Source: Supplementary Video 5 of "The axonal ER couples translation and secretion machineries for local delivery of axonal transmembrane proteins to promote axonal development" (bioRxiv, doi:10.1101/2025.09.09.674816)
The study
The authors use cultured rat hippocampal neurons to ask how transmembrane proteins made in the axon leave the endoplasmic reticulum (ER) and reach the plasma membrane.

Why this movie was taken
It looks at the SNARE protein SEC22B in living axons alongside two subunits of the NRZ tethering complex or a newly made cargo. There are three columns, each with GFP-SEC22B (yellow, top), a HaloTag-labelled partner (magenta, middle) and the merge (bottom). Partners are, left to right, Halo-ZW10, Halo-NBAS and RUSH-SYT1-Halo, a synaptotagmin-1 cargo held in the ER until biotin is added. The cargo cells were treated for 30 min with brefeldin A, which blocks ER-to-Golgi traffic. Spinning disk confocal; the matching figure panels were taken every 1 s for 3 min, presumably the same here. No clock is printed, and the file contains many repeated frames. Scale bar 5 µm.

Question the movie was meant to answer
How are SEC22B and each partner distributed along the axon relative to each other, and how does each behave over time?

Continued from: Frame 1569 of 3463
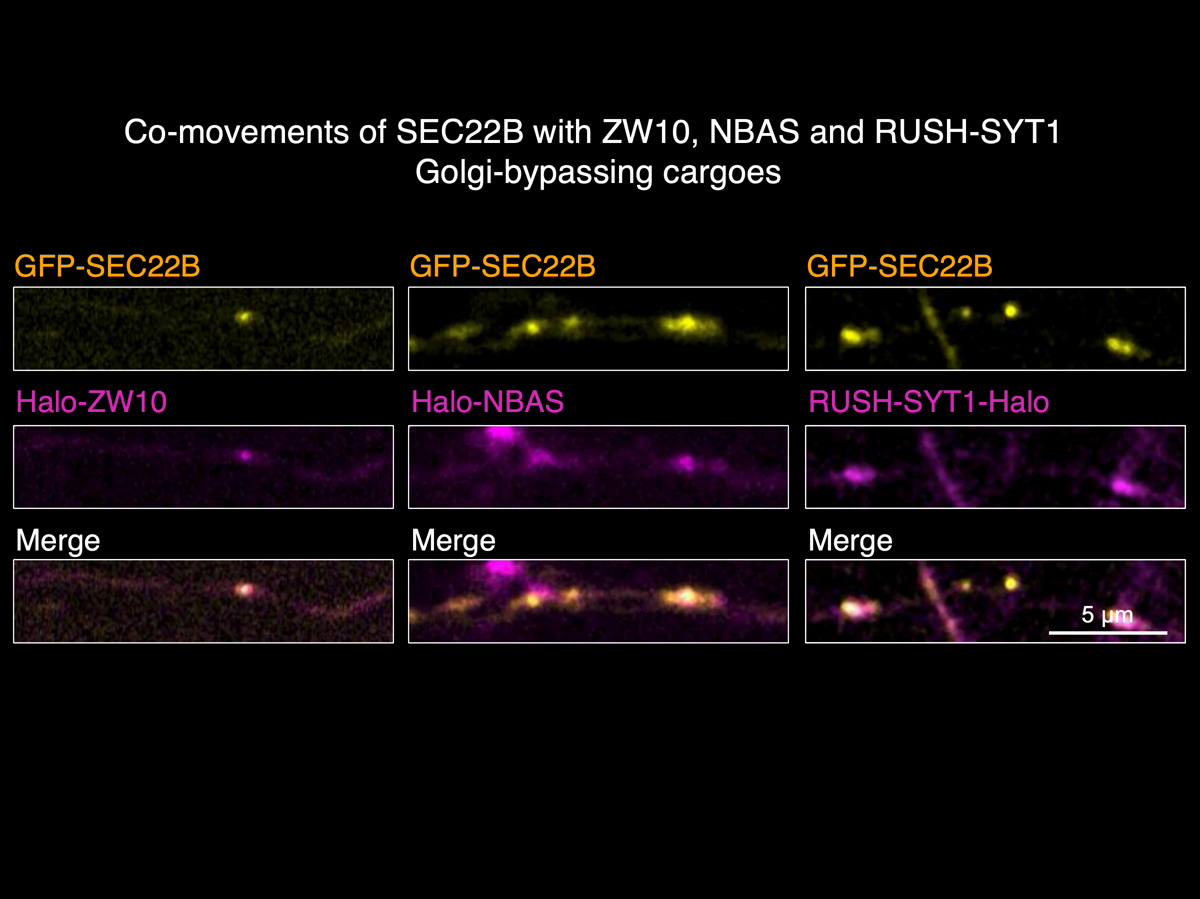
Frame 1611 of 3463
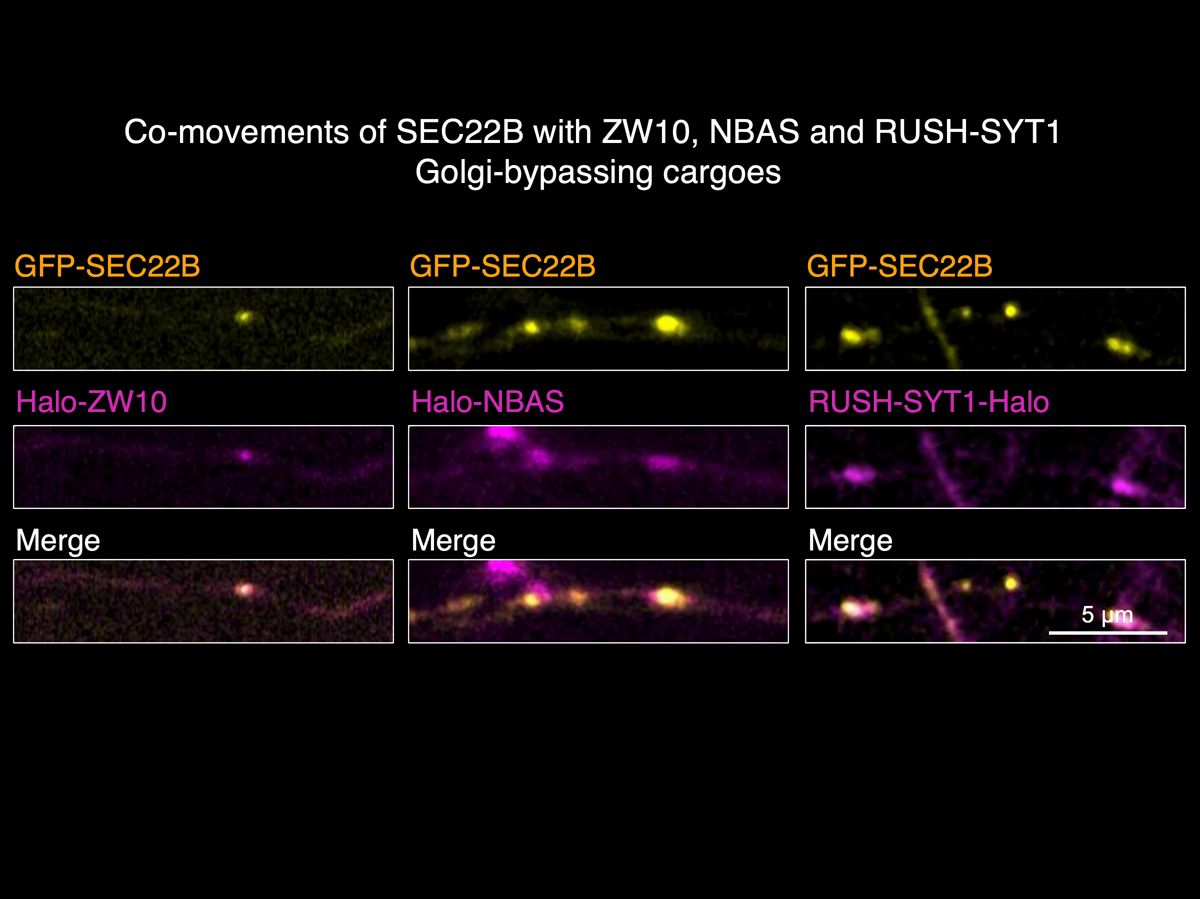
The SEC22B–NBAS carrier gathers in its outlying swelling, runs about 1.5 µm away from the resident SEC22B spot, then reverses and returns roughly 2.1 µm, its third visit. Before the run, the small swelling carrying both proteins sits almost 2 µm ahead of the main body. It is no longer distinct once the body advances, so a retracting tubule or a small carrier rejoining the larger one would both fit.

As the carrier leaves, the dimmer SEC22B spot reappears in place with little NBAS. The second contact therefore did not produce a lasting merger, although brief fusion or exchange remains possible. Repeated returns favour a local docking or stopping site. The reunited SEC22B signal becomes compact and bright, which overlap alone could explain, and NBAS ends slightly beyond the resident site, as on the previous visit.

NBAS leads by about 0.5 µm on the outward run and by about 0.3 µm on the way back. The lead again changes side with direction, which fits the later-exposure explanation and argues against a fixed NBAS-rich end. The ZW10 and SYT1 axons are unchanged.

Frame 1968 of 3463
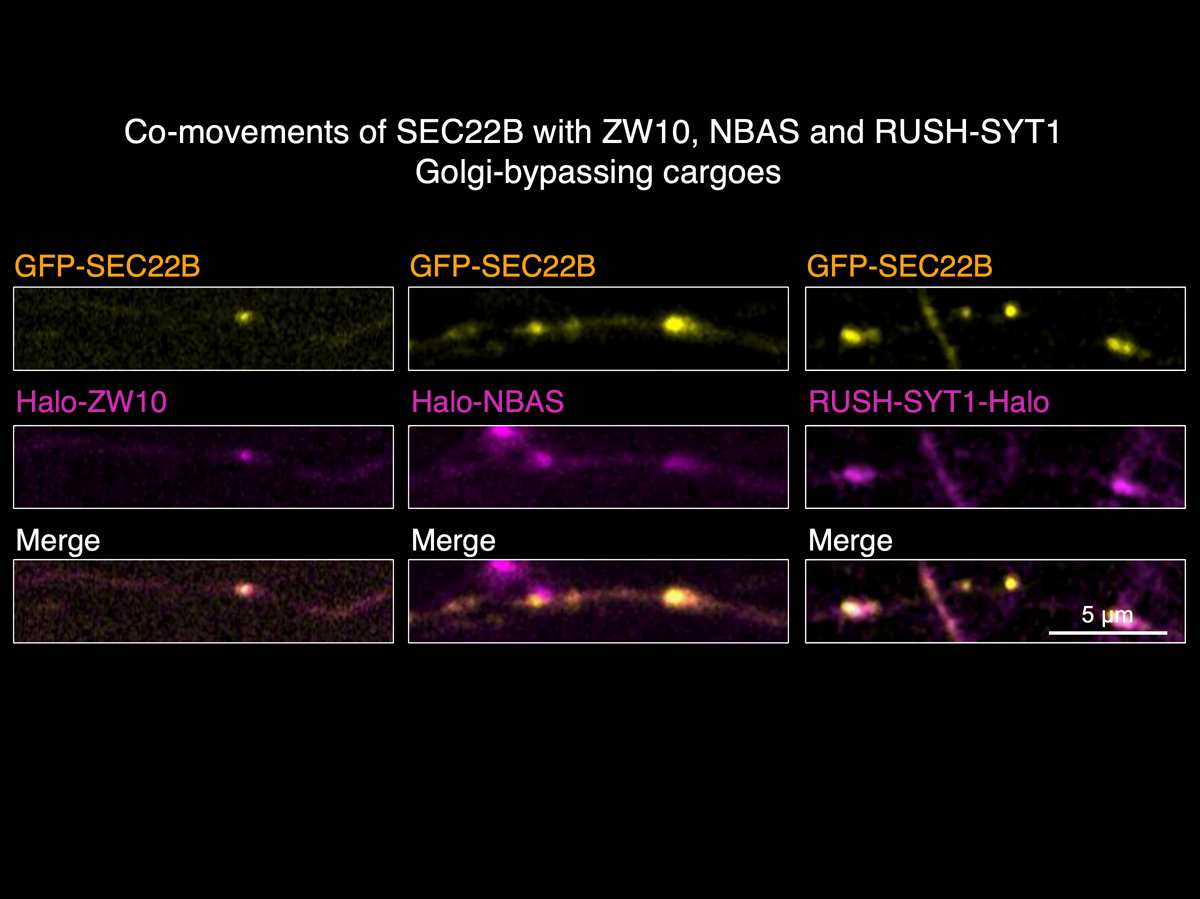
The SEC22B–NBAS carrier stays at the resident spot while a smaller SEC22B–NBAS membrane repeatedly leaves it and comes back. After one brief extension, a small swelling with both proteins makes about three longer trips, each reaching up to about 3 µm from the carrier before retreating. It merges with the body between trips and at the end. The extension is detached in appearance: SEC22B between swelling and body is no higher than when no swelling is out, and the faint NBAS strand there is also present at those times. A small carrier shuttling out and rejoining fits at least as well as a tubule, although a very thin connection could escape detection.

The body itself resolves into two SEC22B lobes roughly 0.7 µm apart. NBAS lies with the lobe beyond the resident position, so these are probably the carrier and the resident spot side by side. Later the carrier slides back and forth between that position and the resident site several times, and SEC22B becomes one bright spot whenever they overlap, including at the end. This argues against one membrane simply stretching and rounding up, but fusion remains unproven.

The other NBAS structures stay essentially in place, and the ZW10 and SYT1 axons are unchanged.

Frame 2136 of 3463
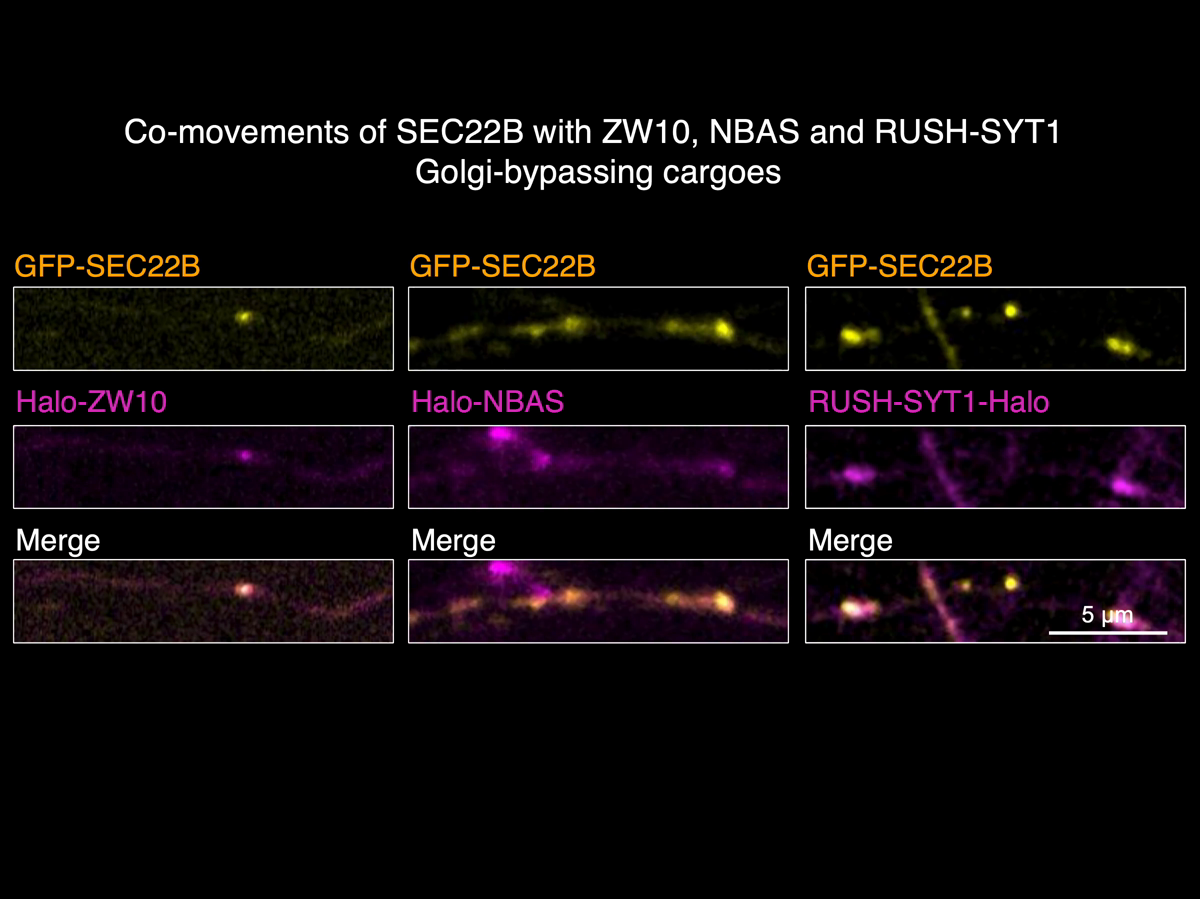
The SEC22B–NBAS carrier separates from the resident SEC22B spot twice more, with a visit between that takes it past the spot. It first runs about 1.7 µm outward, leaving a small resident spot behind, so the single bright spot in my last note was probably overlap, not lasting fusion.

On return, two SEC22B lobes again sit about 0.7–1 µm apart, with the NBAS peak beyond the resident site. That fits the carrier slipping alongside and past an NBAS-poor neighbour better than one membrane stretching. It lingers there, moves back over the site, then runs outward with NBAS, about 3.3 µm in all from its parked position. Weak SEC22B still links it to the resident spot; this could be a tubule or shaft ER. Brief membrane exchange remains possible.

While the carrier is parked, a faint SEC22B swelling without a matching NBAS peak appears on the shaft beyond it and moves about 1 µm to the SEC22B spot beside the stationary NBAS structure. That spot brightens by about a third as the swelling reaches it and stays brighter, which fits a small SEC22B membrane arriving and merging or docking. Where it came from is unseen, because images are missing just before. The ZW10 and SYT1 axons are unchanged.

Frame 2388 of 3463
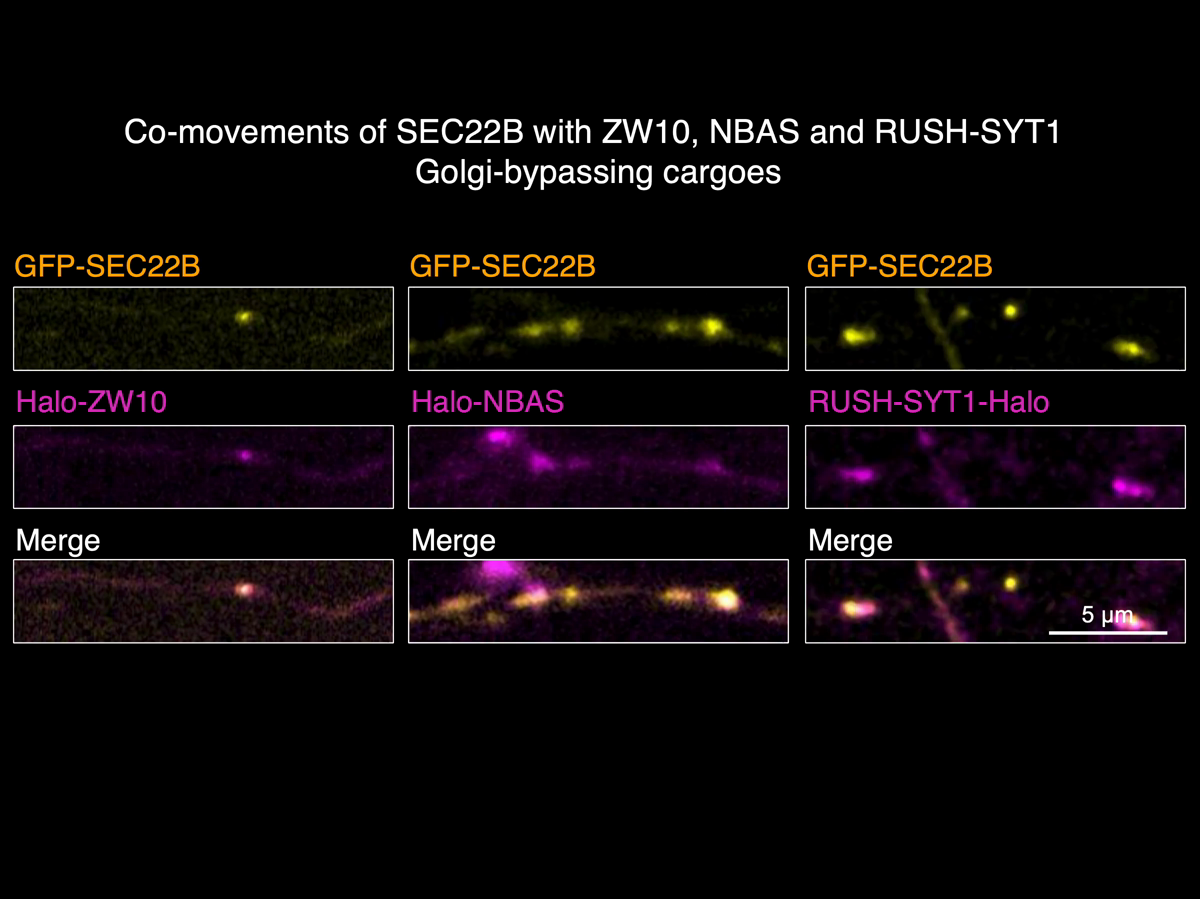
The SEC22B–NBAS carrier repeats its shuttle, returning about 2 µm until it overlaps the resident SEC22B spot, then reversing outward by about the same distance. It pauses roughly 2.4 µm from that spot and slips back about 0.6 µm, where this axon's images end. NBAS follows each step. The resident spot is again distinct in place, so this contact also leaves no visible merger; brief membrane exchange remains possible. The merged NBAS view then shows the starting arrangement again, which is not a return of the carrier.

Farther along, the SEC22B spot about 1.5 µm from the stationary NBAS spot keeps the brightness it gained when the small swelling arrived. Membrane arrival there therefore remains more likely than flicker.

The SYT1 axon changes for the first time, near the end. One elongated structure shifts its SEC22B peak by about 0.4–0.6 µm, and SYT1 extends the same way, while the two round spots stay nearly still. This hints that cargo and SNARE move together despite brefeldin A, but SYT1 also dims in the crossing neurite, so focus could contribute. The ZW10 axon is unchanged.

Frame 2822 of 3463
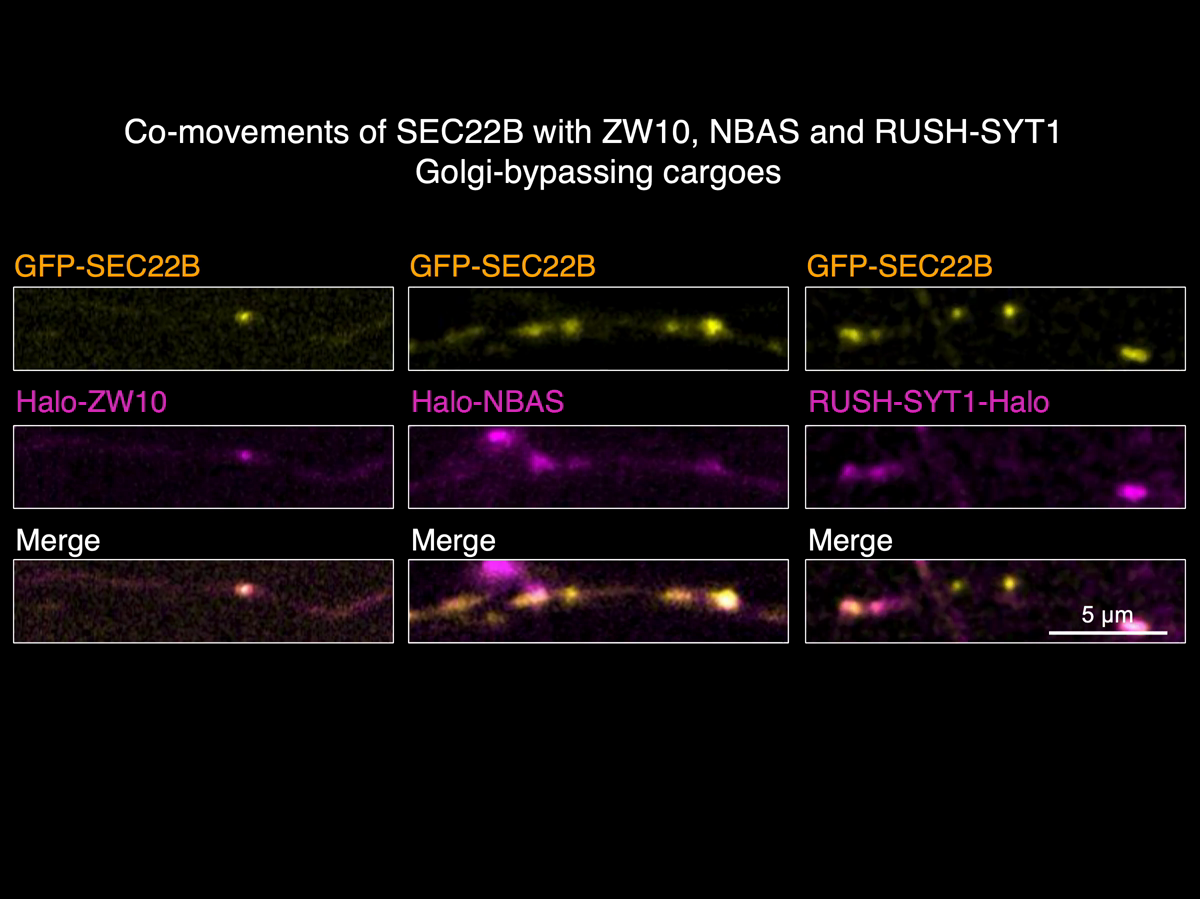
The SYT1 cargo and SEC22B now clearly move together, on two membranes that shuttle or change shape locally despite brefeldin A. The elongated structure farther from the crossing neurite slips back about 0.2 µm, then makes two outward excursions of roughly 0.7 µm, mostly falling back after each. Both proteins follow each step. The cargo-poor round SEC22B spots stay put, so neither drift nor the focus change I considered earlier explains this. Opposing motors or a tethered membrane would fit such back-and-forth motion with little net travel.

The other elongated structure goes from compact to drawn out, ending as two SYT1 lobes about 1.4 µm apart, the inner one, toward the crossing neurite, with fainter SEC22B. Its main SYT1 mass slowly changes sides relative to the SEC22B peak, from about 0.3 µm on the neurite side to about 0.3 µm on the far side, and stays there. Exposure delay cannot give such a lasting offset in a nearly still structure. The cargo-rich membrane therefore seems partly distinct from the brightest SEC22B membrane, lying against it or sliding along it.

Co-movement supports a shared or linked membrane, but delivery to the plasma membrane is not shown. The ZW10 and NBAS axons are unchanged, both held images.

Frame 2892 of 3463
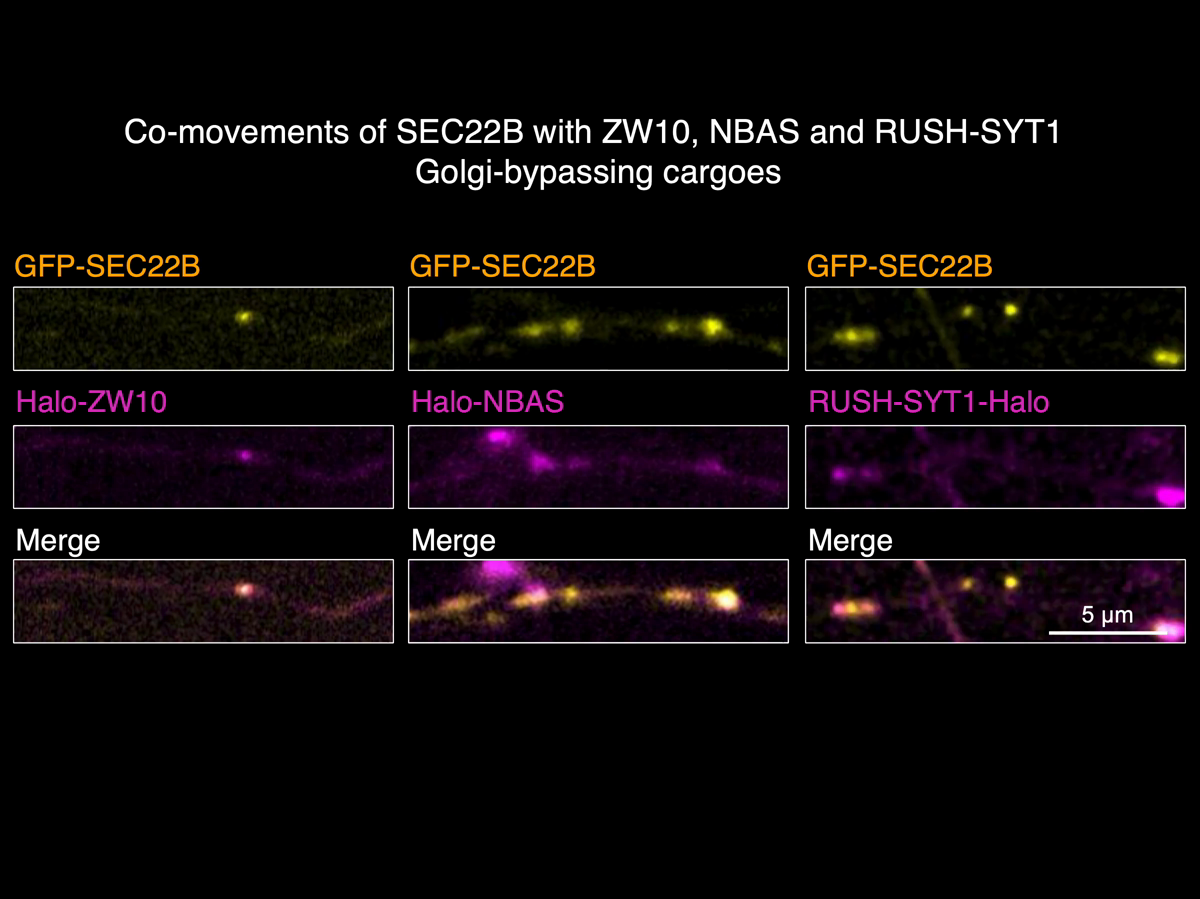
The SYT1 carrier farther from the crossing neurite turns local shuttling into net transport, with SEC22B aboard. It slips back about 0.2 µm toward the neurite, advances roughly 0.7 µm, retreats again, then makes its longest run so far, about 1.5 µm, reaching the edge of the imaged area. Its net gain is about 1.5 µm, so a tightly tethered membrane is now less likely than motor-driven movement with reversals. SYT1 sits about 0.4 µm ahead just before the final run and up to 0.8 µm ahead during it; movement between exposures could explain this.

The other SYT1 structure keeps two lobes, about 1.1 µm apart at the end, but they shift. The outer SYT1 lobe creeps about 0.4 µm away from the neurite, while the inner one moves a similar distance toward the body. SEC22B spans both and peaks between them. One stretched membrane would fit, as would two cargo-rich carriers on either side of a cargo-poor SEC22B body.

The brighter SYT1-poor SEC22B spot stays put, while the dimmer one wavers, ending nearly 0.5 µm closer to it with little cargo. SEC22B mobility therefore does not require detectable SYT1. The ZW10 and NBAS axons are unchanged.

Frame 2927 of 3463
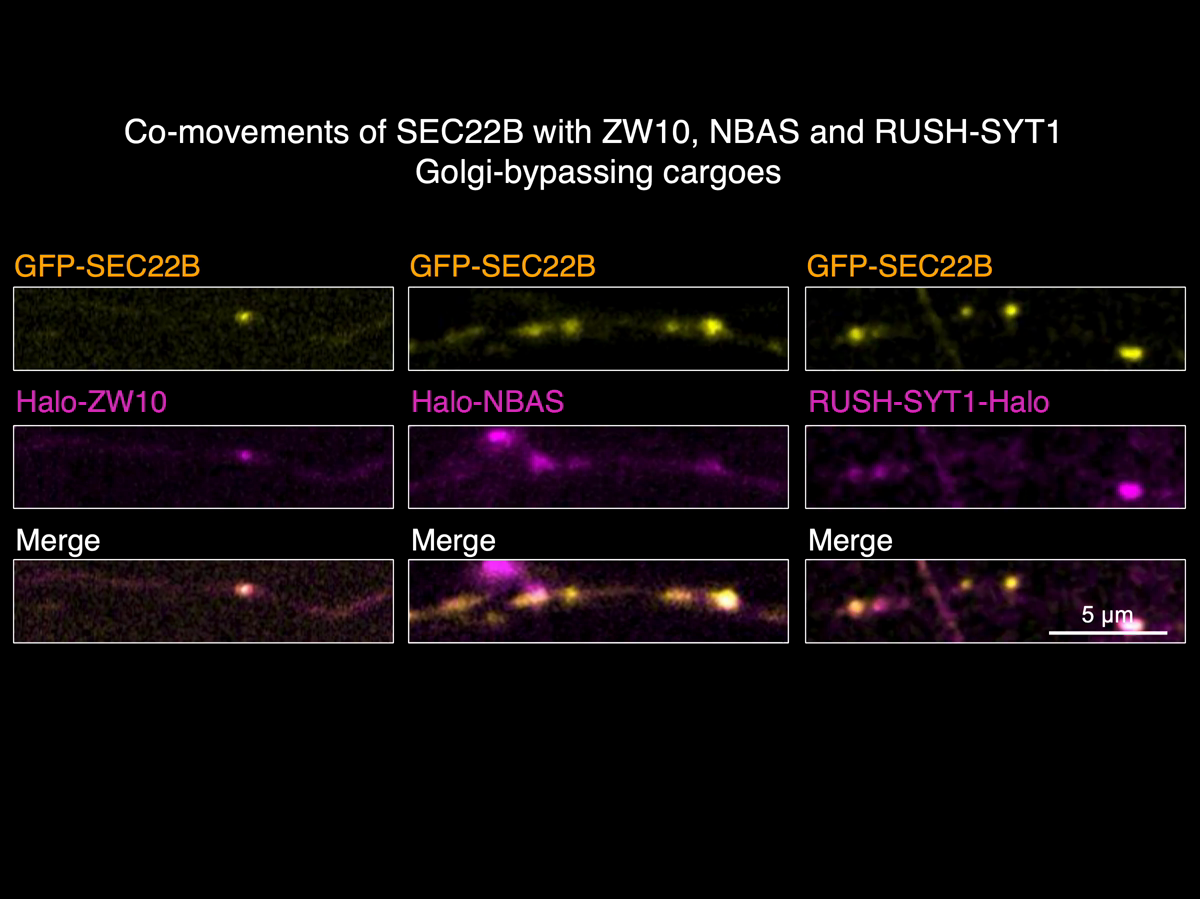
Two SYT1 carriers now move in this axon. The one that had run to the edge of the imaged area pauses there, then turns back, carrying SEC22B about 1.8 µm toward the crossing neurite. This erases the net gain I described last time, so that run did not begin sustained one-way transport. Pausing and reversing again fit opposing motors. SYT1 starts back first and leads SEC22B by about 0.3–0.6 µm, then the two realign as movement slows. Because SYT1 led the outward run as well, later exposure of that channel explains the gap better than cargo fixed at one end.

In the other structure, the outer SYT1 lobe leaves. It draws away from the SEC22B body, becomes a separate spot about 1 µm out with fainter SEC22B, and is gone from its place in the next image, when SEC22B appears at the opposite edge of the imaged area. Cargo and a small share of SEC22B have therefore probably departed as one carrier, under brefeldin A, while most SEC22B stays behind with weaker SYT1. The inner lobe remains about 1 µm away on the neurite side.

The cargo-poor SEC22B spots stay essentially in place, ruling out drift. The ZW10 and NBAS axons are unchanged.

